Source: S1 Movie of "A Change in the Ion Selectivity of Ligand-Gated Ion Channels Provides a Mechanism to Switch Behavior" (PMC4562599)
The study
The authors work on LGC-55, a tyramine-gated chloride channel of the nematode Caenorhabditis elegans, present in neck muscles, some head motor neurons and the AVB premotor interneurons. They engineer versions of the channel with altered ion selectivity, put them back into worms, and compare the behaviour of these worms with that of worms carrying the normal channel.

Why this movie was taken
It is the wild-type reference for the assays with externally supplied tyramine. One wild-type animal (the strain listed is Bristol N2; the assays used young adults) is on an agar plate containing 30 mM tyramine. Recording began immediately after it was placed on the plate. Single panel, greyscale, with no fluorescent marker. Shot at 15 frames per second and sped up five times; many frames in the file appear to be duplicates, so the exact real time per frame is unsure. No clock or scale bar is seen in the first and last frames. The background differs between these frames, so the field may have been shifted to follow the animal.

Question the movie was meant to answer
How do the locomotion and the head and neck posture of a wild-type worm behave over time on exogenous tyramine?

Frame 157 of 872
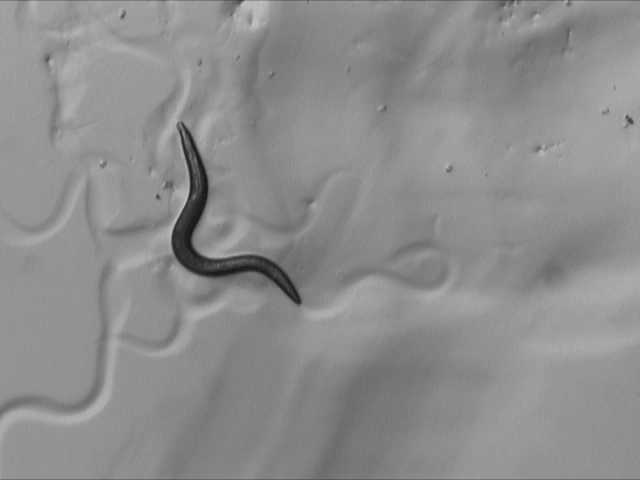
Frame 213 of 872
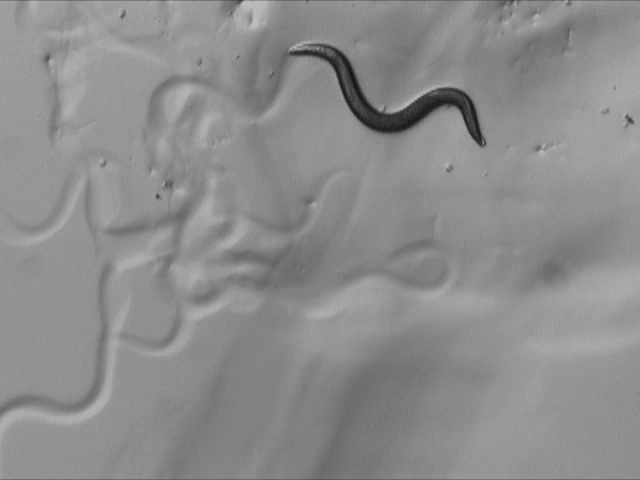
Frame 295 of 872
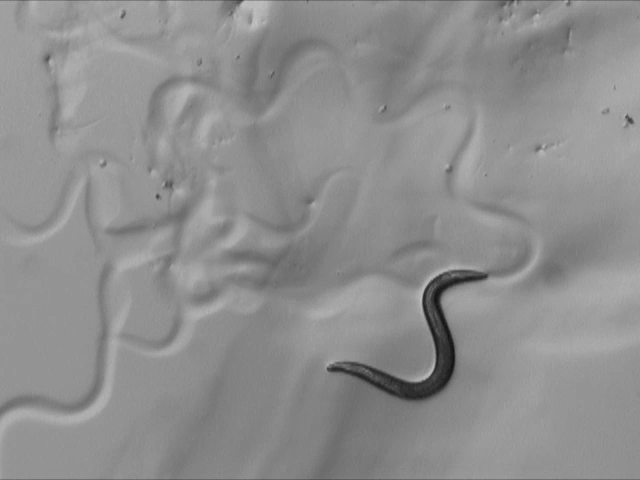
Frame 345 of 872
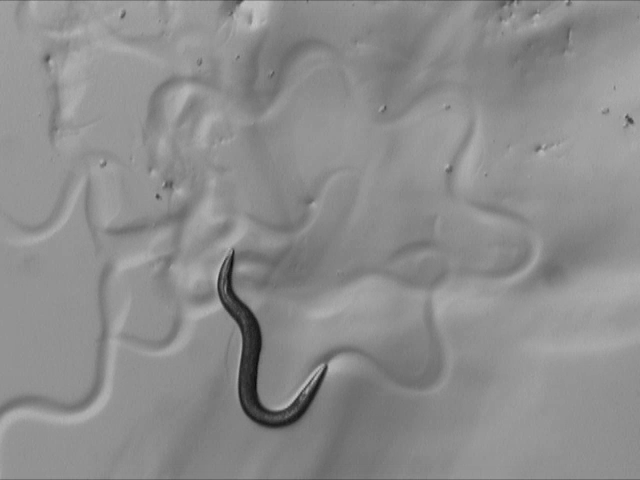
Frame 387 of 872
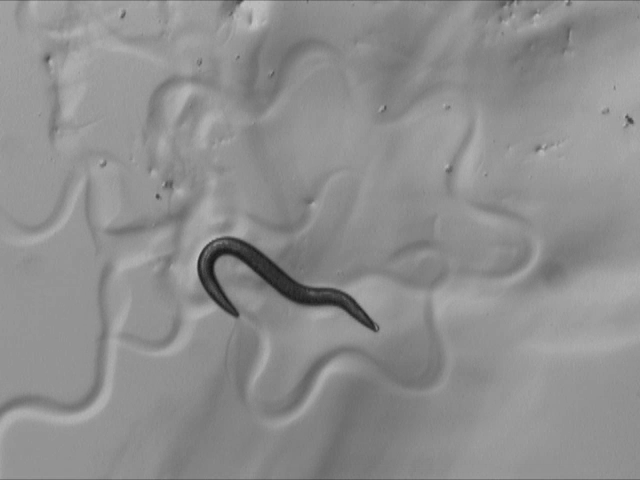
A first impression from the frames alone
The backward loops appear to tighten with exposure. Seen in frames and from the distances in the notes: the first full turn (about frames 150-345) encloses the largest area and takes roughly four to five body lengths. The second (about 345-490) takes clearly less, roughly two and a half to three. The last, incomplete turn takes less again. Turning per body length therefore rises before travel fails. Inference: one-sided bending may grow as tyramine accumulates, giving a graded readout of drug action earlier than immobility. The loops are few, and existing ruts could constrain the later ones.

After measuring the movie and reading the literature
One tyramine-treated worm backs in tighter circles later
One wild-type worm on a tyramine plate backed up first in a wide circle and then in circles about half as wide, as its body waves became more lopsided to one side; turning did not clearly keep tightening after that, and the cause was not tested.

This rests on one wild-type worm; whether tyramine causes the effect cannot be tested with these movies. They contain no second wild-type animal on tyramine, no dose series, no ser-2 mutant and no untreated long reversal.

The worm moves forward, coils its head, then backs up, always curving to the same side, until it stalls near frame 550. Fig 5A already appears to draw this path, with its wide and small loops. The paper plots neck length, body length, immobilisation and bend counts, not turning.

The first full backward circle took 4.60 body lengths and the second 2.69, close to the first reader's estimates. The third, unfinished one turned 280 degrees in 1.89 body lengths, about the second loop's rate (148 against 134 degrees per body length), and its area is not smaller. So one of the two claimed tightenings holds.

Wave by wave, turning averages 82 degrees per body length for seven waves and 138 for the next six. How sure is this? Cutting the run seven different ways always gave a higher later mean, but the test reached p < 0.05 in five of seven and two cuts preferred no change. A step beat a steady rise in six of seven, sometimes by almost nothing. Turning also fell within the first loop before rising. I therefore claim more turning later, not a proven jump and not a steady climb.

The wave does not grow; its midpoint shifts towards the inside of the circle. Slowing is a partial confound: turning and speed are negatively correlated across the run, although speed hardly changes across the break itself. The break also falls close to the tail's entry into churned agar, which could have triggered it.

In S2, one worm with the altered channel circles forwards on tyramine; its turning rises within a few body lengths and then stays nearly level for about 50. That argues against progressive tightening, although genotype and direction differ. An egg emerging on the inner side suggests these circles are ventral. In S3 one touch reversal turned about 30 degrees in 1.1 body lengths, too little for a control.

The nearest known work, Donnelly 2013, shows that tyramine acts through SER-2 on VD neurons, that losing VD neurons gives ventral circling, and that SER-2 acts later than LGC-55. A ventral bias on tyramine is thus expected in kind. In S1 the ventral side was not identified, so this link is inference.

What is left as new is small: tighter backward circling before paralysis in one animal. Many worms on fresh agar, at several doses and without ser-2, would decide it.

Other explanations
1) Spontaneous change of steering bias unrelated to dose. For: n = 1; first half-loop was already tighter than the second. Against: higher level lasts six cycles. Probability 0.25.
2) Ruts or rough agar. For: at frames 341-365 the leading tail enters the most churned patch and bends sharply, near the fitted break. Against: 108-160 deg/BL continues through frames 411-505, partly on fresher agar (judged by eye, not measured). As trigger 0.25, as whole cause 0.1.
3) Slowing, or the approach of paralysis, raises turn per distance. For: rate and speed correlate negatively in 7 of 7 binnings, rho -0.42 to -0.70. Against: across the break speed hardly changes (about 1.8 before, 1.7-2.0 after) while turning rises, and turning per frame also rises from 1.45 to about 2.4 deg. Both change together over the movie, so one animal cannot separate them fully. Probability as main cause 0.15.
4) Smooth graded build-up (first reader). For: overall rank correlation 0.24-0.75, p < 0.05 in 4 of 7 binnings; a straight rise fits nearly as well as a step in 3 of 7. Against: no trend within either part; decline inside loop 1; last loop not smaller. Probability 0.25.
5) Tracking or pan artefact. Against: two path measures agree within about 4%, pan check 2 px, loops visible as tracks. Probability 0.03.

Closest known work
Nearest: PMC3614513 (Donnelly 2013; opened in passages and one section). Same: tyramine/SER-2/VD gives ventral asymmetry; VD ablation gives ventral circles (2.20 BL radius), DD ablation dorsal circles (0.61 BL); fast LGC-55 then slower SER-2 effects on 30 mM tyramine. Left as new: backward circling on tyramine itself, and its change of turning rate before paralysis, in one animal.
PMC4562599 (source; opened): path drawn, turning not measured.
PMC6062986 (opened): SER-2 lowers RME activity in backing and omega turns; no tyramine-plate paths in the passages seen.
PMC8932558 (opened): restates SER-2/VD ventral bending, adds FLP-18.
PMC6027898 (opened): immobilisation scored each minute, no path shape.
The earlier LGC-55 paper (Pirri 2009, Neuron) did not come up in the search and was not read.

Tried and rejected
My first claim of a clear one-step jump was narrowed after re-binning seven ways. First S2 tracking run timed out without output, redone in checks. Main-movie midlines at frames 55-117 invalid (head touches body), excluded. S3 before frame 249 invalid (hair, head/tail flip). Search for the vulva in S1 failed. Real time per frame could not be settled. Literature searches on circling, curved reversals and drug-induced bias found no direct match.

